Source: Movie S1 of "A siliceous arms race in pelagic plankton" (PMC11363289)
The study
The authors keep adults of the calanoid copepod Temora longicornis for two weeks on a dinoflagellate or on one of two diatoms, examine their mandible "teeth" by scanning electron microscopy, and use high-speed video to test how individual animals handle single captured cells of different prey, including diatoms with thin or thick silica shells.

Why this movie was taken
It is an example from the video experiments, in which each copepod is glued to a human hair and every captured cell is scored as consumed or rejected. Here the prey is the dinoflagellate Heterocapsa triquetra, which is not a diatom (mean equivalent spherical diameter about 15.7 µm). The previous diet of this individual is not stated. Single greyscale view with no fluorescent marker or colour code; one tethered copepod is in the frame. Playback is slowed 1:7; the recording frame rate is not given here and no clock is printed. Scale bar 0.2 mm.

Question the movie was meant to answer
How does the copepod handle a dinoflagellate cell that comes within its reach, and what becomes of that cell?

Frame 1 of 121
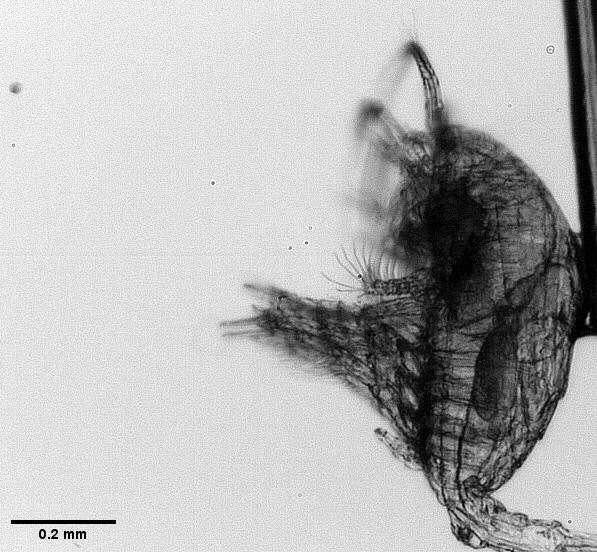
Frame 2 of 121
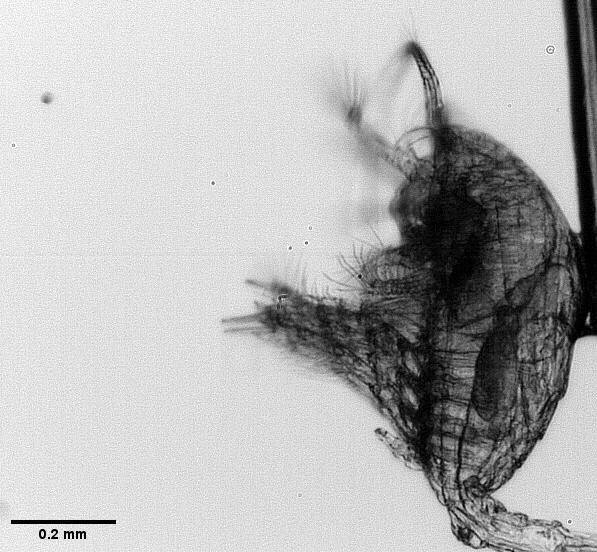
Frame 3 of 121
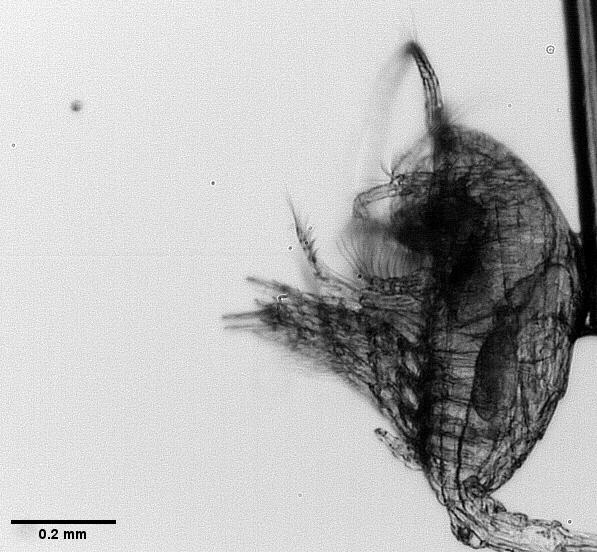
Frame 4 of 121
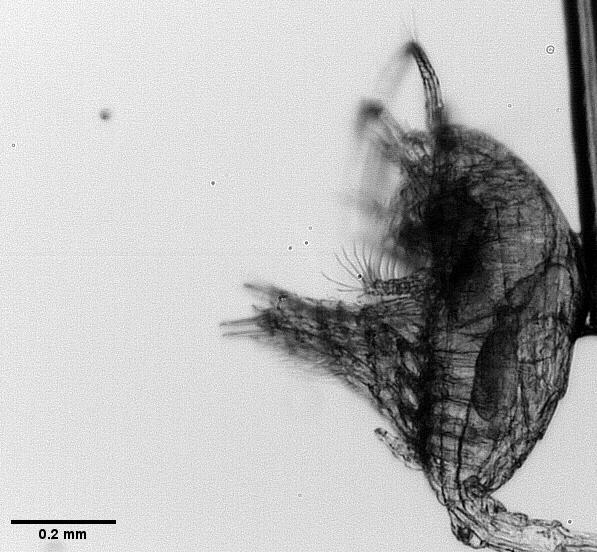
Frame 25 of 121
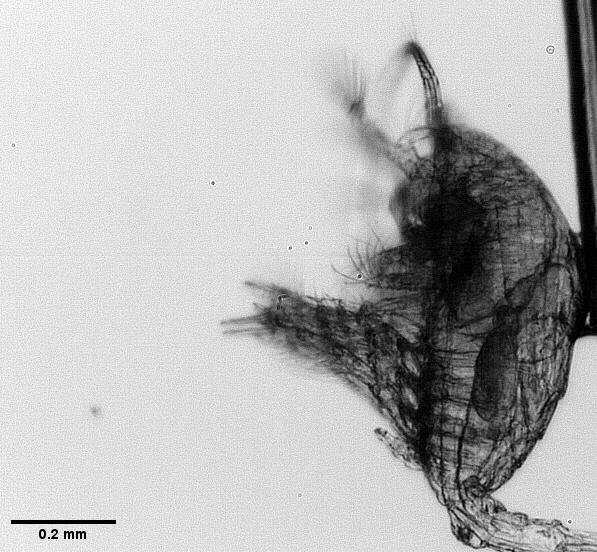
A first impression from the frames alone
The left and right maxillipeds separate at contact, suggesting a one-sided grasp. Seen: in ordinary closing phases (frames 3, 66, 69, 121) one maxilliped is sharp and any partner is only a faint blur close behind it, as expected if the pair beats together. At frame 18, just after contact, two spiny limbs stand well apart: one in roughly the usual forward arc, the other straighter and lying closer to the swimming legs. Such a wide split is not seen in any other sampled frame. Inference: touch may delay or recruit one side only, which would let the animal grasp on the side where the cell arrived while the other limb keeps to the rhythm. A brief mechanical obstruction of one limb by the cell is another possibility.

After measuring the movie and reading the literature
The "second grasping limb" is a swimming leg
When the algal cell reaches this copepod's mouthparts, a second spiny limb does stand out for one frame, but it matches a front swimming leg briefly lifted off the leg bundle, not one of the two grasping limbs acting alone.

What cannot be tested comes first. There is one capture, seen from the side at about 10 ms per frame, and the cell is hidden after frame 15. So neither a trigger by touch nor a side preference can be tested here.

The first reader saw two spiny limbs standing apart in frame 18 and read them as left and right maxillipeds split by a one-sided grasp. The limbs are there, in 1 of 121 frames. The identification is not supported.

The folded swimming legs point forward in a bundle, and the tip of the uppermost leg follows the feeding beat between 279 and 286 px before contact. In frame 18 its usual place is empty and the same outline, with the same dark joint, lies 17 px (about 33 um) higher, where the "second maxilliped" was reported. A template of that limb landed on the resting leg tip in 120 of 120 other frames. As a control, a maxilliped template landed in the maxilliped area in 12 of 12 frames tested. At the raised limb the maxilliped template scores 0.56 and the leg template 0.82. The rest of the bundle drops about 8 px in frame 18 and 19 px in frame 19 while the body stays still.

One result complicates this. A second, faint leg tip, about 26 px below the raised one, fits the leg template almost as well, 0.80. The front pair may have split, or a deeper leg may have been uncovered; the movie does not decide. The raised limb's base is hidden, so "first swimming leg" rests on position and shape.

In Movie S3 the uppermost leg rests raised, looks like the frame-18 limb, and appears with two separate maxillipeds. Separated maxillipeds also appear in ordinary beats in 2 of 2 other movies, so a visible gap, which viewing angle can produce, would not show a one-sided grasp.

What remains is a short swimming-leg movement as the cell is drawn in. A clear leg lift recurs in 1 of 2 other movies (S3 frame 47); some leg rearrangement during handling occurs in both. It is not specific: S2 jumps while its cell is distant, and slower leg shifts occur in S1 with no cell visible. I infer a small kick or posture change; function is untested.

The paper's text, SI Appendix, Fig. 1 and first page of Dataset S2 describe no limb timing. The nearest opened work reports synchronous maxillipeds at about 35 Hz. Searches found no match for the leg movement, but older literature was not reachable. The claimed grasp is most likely a misidentified swimming leg.

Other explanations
1. One maxilliped delayed or recruited alone (first reader): for, two spiny limbs diverge just after the cell arrives, and a leg tip remains below in frame 18 (0.80), so the raised limb could in principle be extra; against, it fits the leg template (0.82) and not the maxilliped template (0.56), and the remaining leg tip is about 9-10 px below the usual place and faint. Probability 0.03.
2. One maxilliped blocked by the cell: same objection. 0.01.
3. Frame blending: for, two leg-tip images in one frame; against, the raised limb is sharp at a place empty in frames 17 and 19, and dust is not doubled. 0.02.
Meaning of the leg lift, all untested: (a) small incomplete kick or jump started by the touch, 0.45: S2 and S3 show larger leg sweeps; (b) twitch or posture change unrelated to the cell, 0.35: slower shifts up to about 12 px occur at frames 33-42 with no cell visible, and S2 jumps while the cell is distant; (c) active help in handling, 0.2.
Left-right split of the P1 pair: favoured by the two leg-tip images, but the lower one could be another leg or ramus; undecided.

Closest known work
Nearest opened: PMC6882890 (passages), free-swimming Leptodiaptomus sicilis. Same: maxillipeds beat synchronously, 7 cycles in 0.2 s (about 35 Hz), close to the apparent 33 Hz here. Differs: no swimming-leg movement in the passages read.
PMC3483301 (passages): Temora longicornis nauplii respond only once prey touches setae. Same genus and contact response; differs in stage and limbs; the lateral turns with asymmetric strokes are part of ambush attack jumps.
PMC10336373 (passages): Centropages and diatom chains; nothing matching in the passages read.
PMC10571817 (passages): Paracalanus beating and rejection at 1000 frames/s; no leg passage returned.
PMC3480368: search result only.
Recalled, not opened: Koehl and Strickler 1981; Price, Paffenhofer and Strickler 1983, on asymmetric mouthpart movements at capture, so even a true one-sided grasp would probably not be new.
Left as new: nothing for the grasp; for the leg lift, one undescribed event with no tested cause.

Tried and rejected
Tests the reinterpretation needs: limb identity (run, with positive control); frame blending, drift (run, negative); other movies (run). Tests that cannot be run: trigger by contact and side preference (one capture, side view, cell hidden), P1 identity at its base.
Gap-darkness split detector: frame 18 highest at 94, but ordinary beats reach 60-76, so not used. Phase correlation of S3 far legs gave at most 2.5 px during the plainly visible sweep at frames 48-50: failed its positive control, images and kymograph used instead. S2 phase correlation at frames 6-10 is unreliable because the animal jumps.

